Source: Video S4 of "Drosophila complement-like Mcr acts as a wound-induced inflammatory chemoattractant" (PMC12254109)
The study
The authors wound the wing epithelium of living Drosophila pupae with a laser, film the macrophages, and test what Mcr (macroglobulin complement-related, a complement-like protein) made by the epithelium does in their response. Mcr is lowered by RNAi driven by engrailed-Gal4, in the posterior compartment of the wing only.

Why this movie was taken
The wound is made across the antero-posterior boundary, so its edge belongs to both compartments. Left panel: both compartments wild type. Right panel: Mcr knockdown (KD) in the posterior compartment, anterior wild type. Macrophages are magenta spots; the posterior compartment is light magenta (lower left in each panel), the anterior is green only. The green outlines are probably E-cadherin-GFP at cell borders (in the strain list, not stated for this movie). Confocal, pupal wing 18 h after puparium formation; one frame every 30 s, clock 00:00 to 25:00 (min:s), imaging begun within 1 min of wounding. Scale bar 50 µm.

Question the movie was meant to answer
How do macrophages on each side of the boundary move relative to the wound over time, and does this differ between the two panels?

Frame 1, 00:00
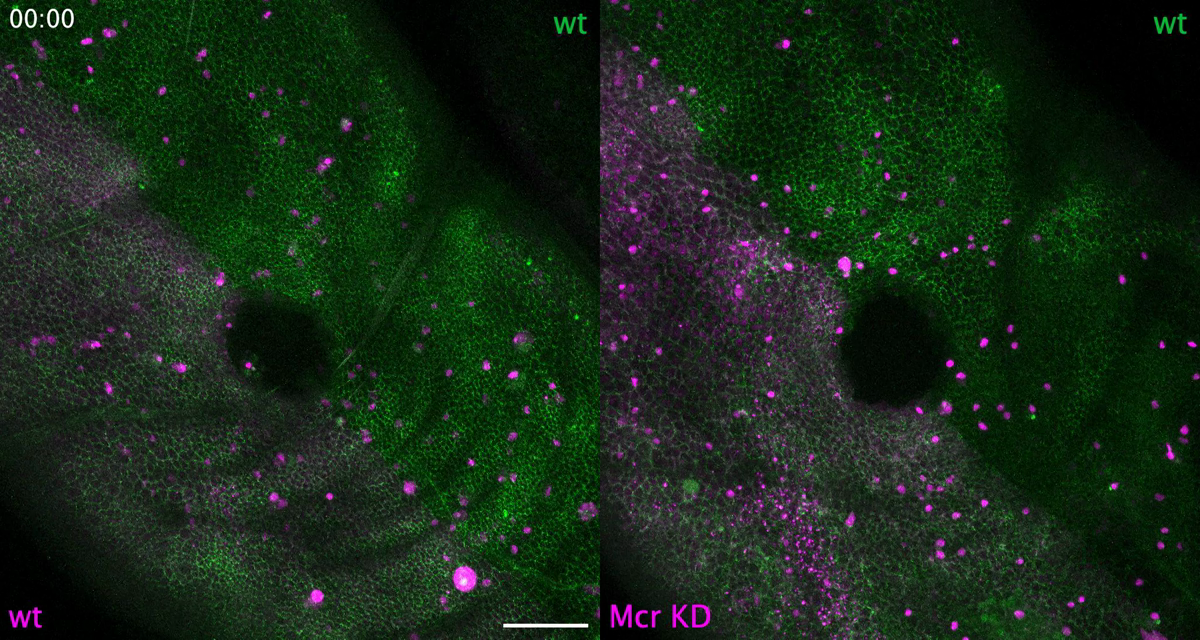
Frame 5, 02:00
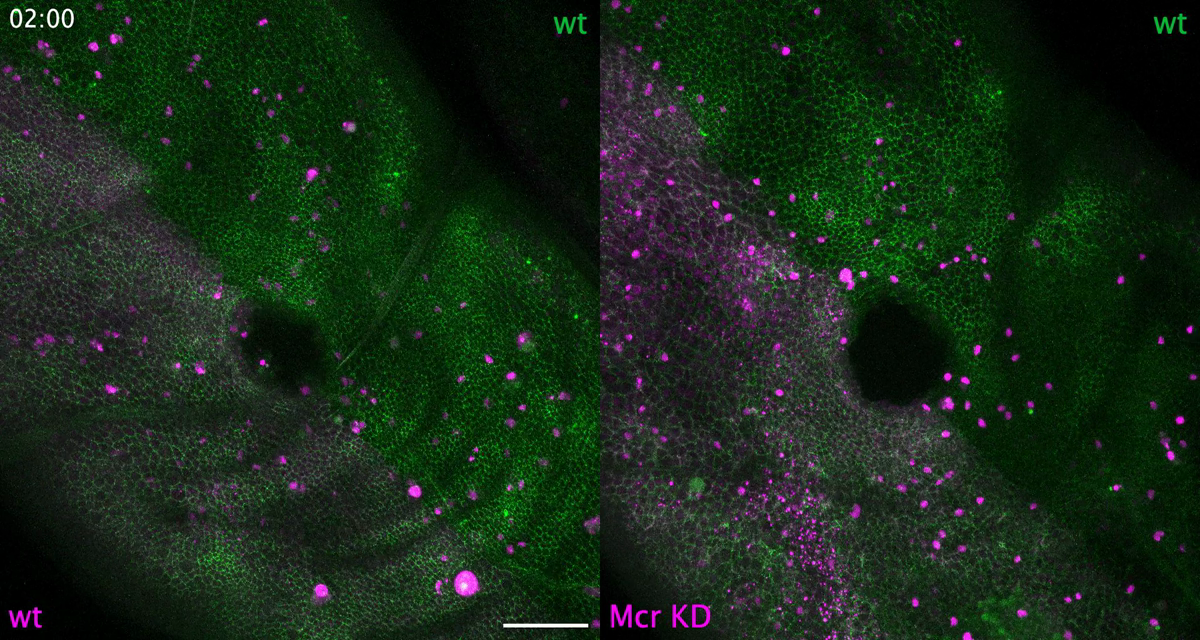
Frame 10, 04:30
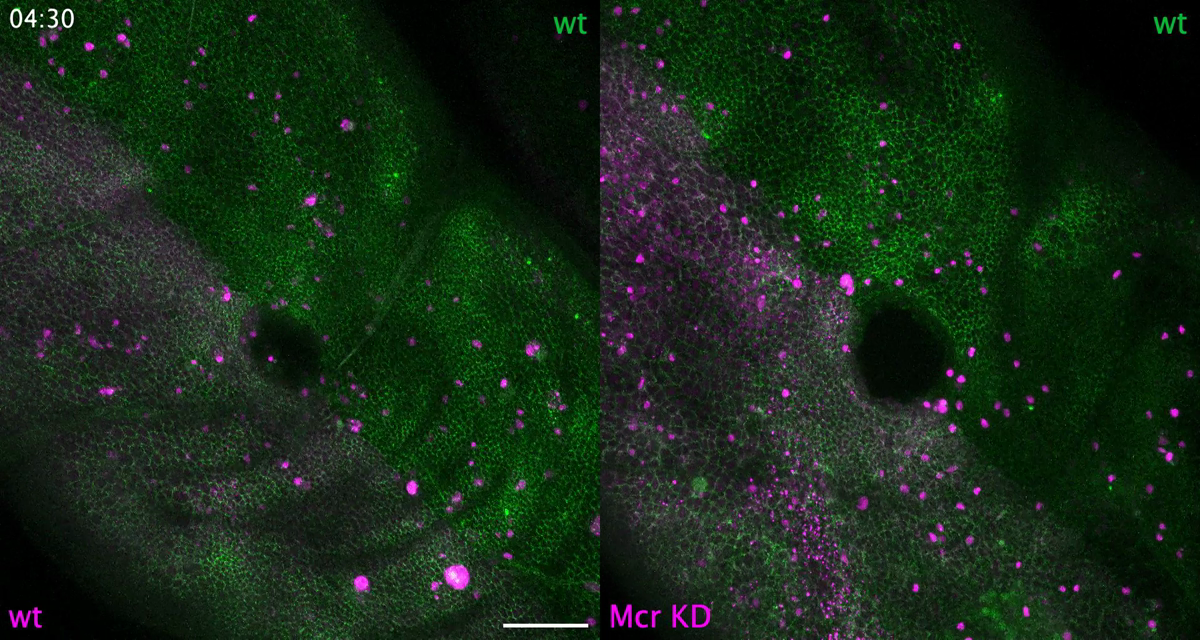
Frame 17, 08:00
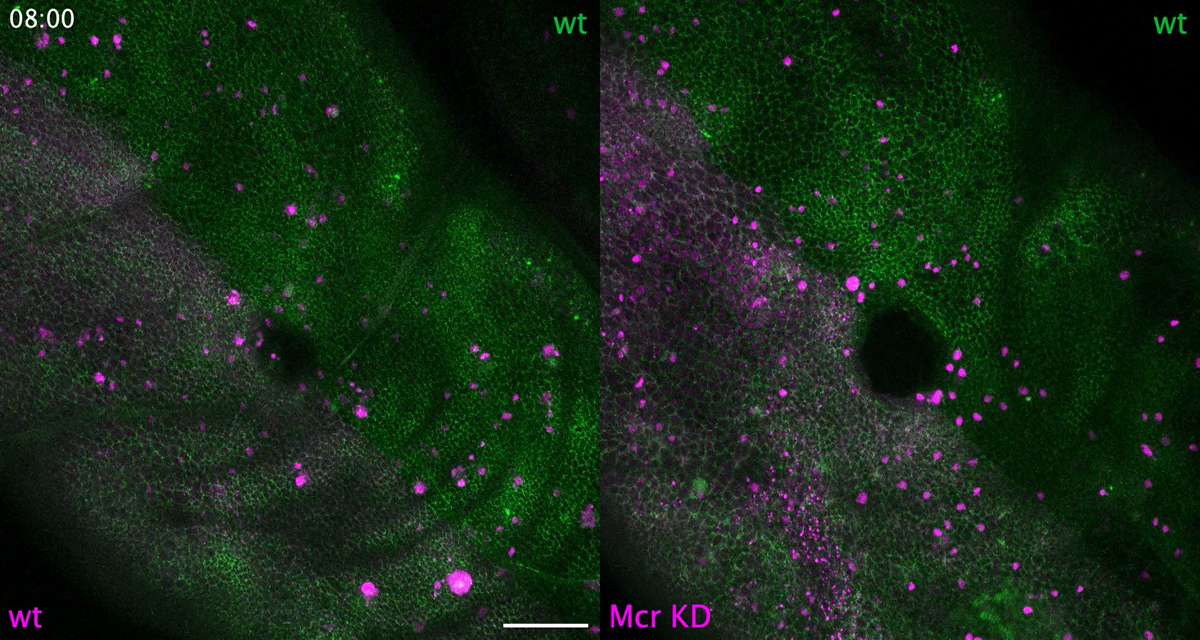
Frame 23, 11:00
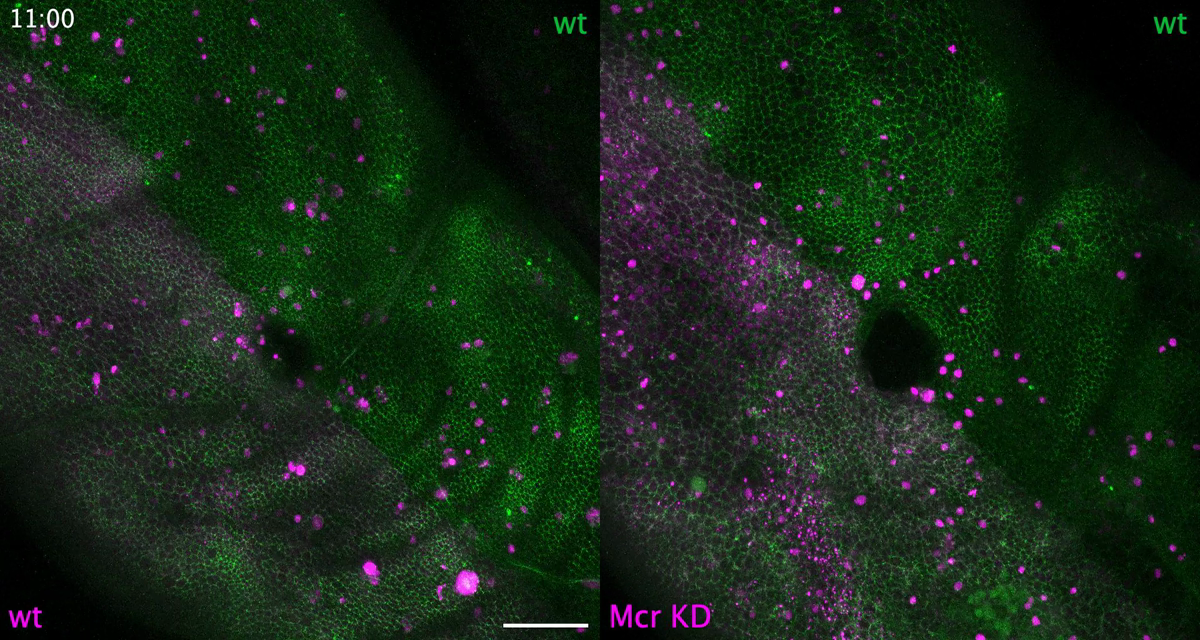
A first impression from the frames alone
A GFP-bright body stays put for about 19 min, then shifts about 10 µm in a minute and ends up touching a macrophage. Seen: a compact GFP-bright body sits on the boundary from the early frames, beside the macrophages that gather there. It barely moves up to 19:00. By 20:00 a similar body lies about 10 µm farther from the wound and stands out more strongly. At 25:00 it has shifted again and a macrophage-marker spot lies directly on it. The surrounding cell outlines make no matching jump. Inference: this could be an extruded or dying epithelial cell, or a junction-rich fragment, that a macrophage picks up and carries away from the wound. If so, local debris could be a competing task that holds macrophages short of the gap. Frame 40 is not on the sheets, so continuity across the jump is likely but not proven.

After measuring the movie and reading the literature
Green body moves with one macrophage near wound
A small bright green body near the wound moves in step with one macrophage nucleus for about 19 minutes, as two other tracked bodies do with theirs (weakly in one), most likely as swallowed or attached cargo, although uptake was not seen.

What cannot be settled comes first: this is a projected two-colour movie with only macrophage nuclei labelled, so it cannot show whether the green body is inside the macrophage, where it came from, or when it was taken up. Uptake was not seen.

Beside the wild-type wound a compact green body, 5-6 µm across, can be found in all 51 frames. The reader was right that it shifts about 9 µm between 19:00 and 19:30 while the tissue moves at most about half a pixel per frame. Frame 40, which the reader lacked, shows it beside the same nucleus; identity across that single step is well supported rather than proven.

Two parts need changing. The body does not sit still for 19 minutes: between 5:00 and 6:00 it moves 8.6 µm toward the wound. And the macrophage is no late arrival: a nucleus is beside it from about 4:30 and stays 4-5 µm away to the end. Their steps correlate at 0.93, or 0.80 without the four largest; time-shifted controls reach 0.32 and a neighbouring cluster gives about zero. Before 4:30 magenta overlaps the body, but no nucleus is resolved.

The macrophage marker is nuclear and the green is DE-cadherin-GFP, so the body lies where unlabelled macrophage cytoplasm should be. A swallowed fragment is the simplest reading (about 65%); a body stuck to the outside, or the cell's own GFP, remains possible.

All three bodies tracked stay with one nucleus, but they were picked for lying beside one. The second, in the knockdown panel, travels 57 µm. The third, in mmc4, keeps 5.7 µm from its nucleus for 25 minutes but hardly moves, and its correlation is weaker, 0.61. Those two are paired from the first frame, within about a minute of wounding. Bodies in the Cora-knockdown wing were judged by eye. Three static green spots do not travel.

That cargo holds macrophages short of the gap is untested. The pair here ends 10 µm farther out than it began, which fits; but it first moved inward, and the second carrier ended 23 µm nearer its wound.

The passages and Figs 1 and 3 of the source paper, and its supplement mmc1, do not mention this; Figs 2 and 4 and mmc7 were not opened. Haemocytes phagocytosing wound debris are published in this same preparation (PMC6101747). What is left is small: green-rich bodies travelling with macrophages away from the wound edge, in part before wounding.

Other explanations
1. Body attached to or pushed by the macrophage from outside (20%). For: always lateral, looks like two touching discs. Against: body 2 is towed 57 µm. Not excluded without z.
2. The motile cell's own GFP (the ubi transgene is expected in all cells, established knowledge) or autofluorescence, not cargo (10%). Against: most neighbouring nuclei show no such body (not counted).
3. Extruding epithelial cell with coincidental overlap (under 2%). Against: r = 0.93 against 0.31 shifted.
4. Two different bodies before and after frame 39 (under 5%). Against: same companion nucleus and matching step.
5. Drift, focus or compression (under 1%): tissue stays put.
6. Cargo holds macrophages short of the gap: untested. The pair here ends farther from the wound than it began (51.5 to 61.4 µm), which fits the idea; but it first moved 8 µm toward it, and carrier 2 approached its wound from 83 to 60 µm. Two cells, no comparison with unloaded ones.

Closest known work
PMC6101747 (opened), the nearest: 18 h APF pupal wing, E-cadherin-GFP, haemocytes phagocytose necrotic debris at the wound. Same tissue, age and behaviour. Left as new: GFP-rich bodies moving with macrophages away from the wound edge, two of them paired in frame 1. It says live imaging of phagocytosis of developmental corpses had not yet been observed in pupal models (2018); later work was not searched exhaustively.
PMC6122984 (opened): pupal wing, haemocytes clear necrotic wound debris (EM at 75 h APF).
PMC6113741 (opened): pupal thorax; fat body cells displace debris, haemocytes engulf it.
PMC4912690 (abstract only): corpse engulfment primes macrophages for damage.
PMC6516643 (abstract only): excess apoptotic cells perturb macrophage migration and wound responses in embryos, close to the competing-task idea.
PMC8060507, PMC7428013 (abstracts only): efferocytosis and wound responses or macrophage function, embryo.
PMC3863427 (abstract only): haemocytes phagocytose apoptotic tissue at metamorphosis.

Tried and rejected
Tissue drift (no). Two bodies joined at frames 39-40 (same nucleus, matching step: unlikely). Chance coupling (time-shift and neighbour controls: no). Static green spots as a negative control (do not travel). Looked for uptake: not seen. Automatic search for bodies in other movies was dominated by label text and panel borders, so the number of bodies is not a census. Shared brightening as evidence of shared depth: only weak.

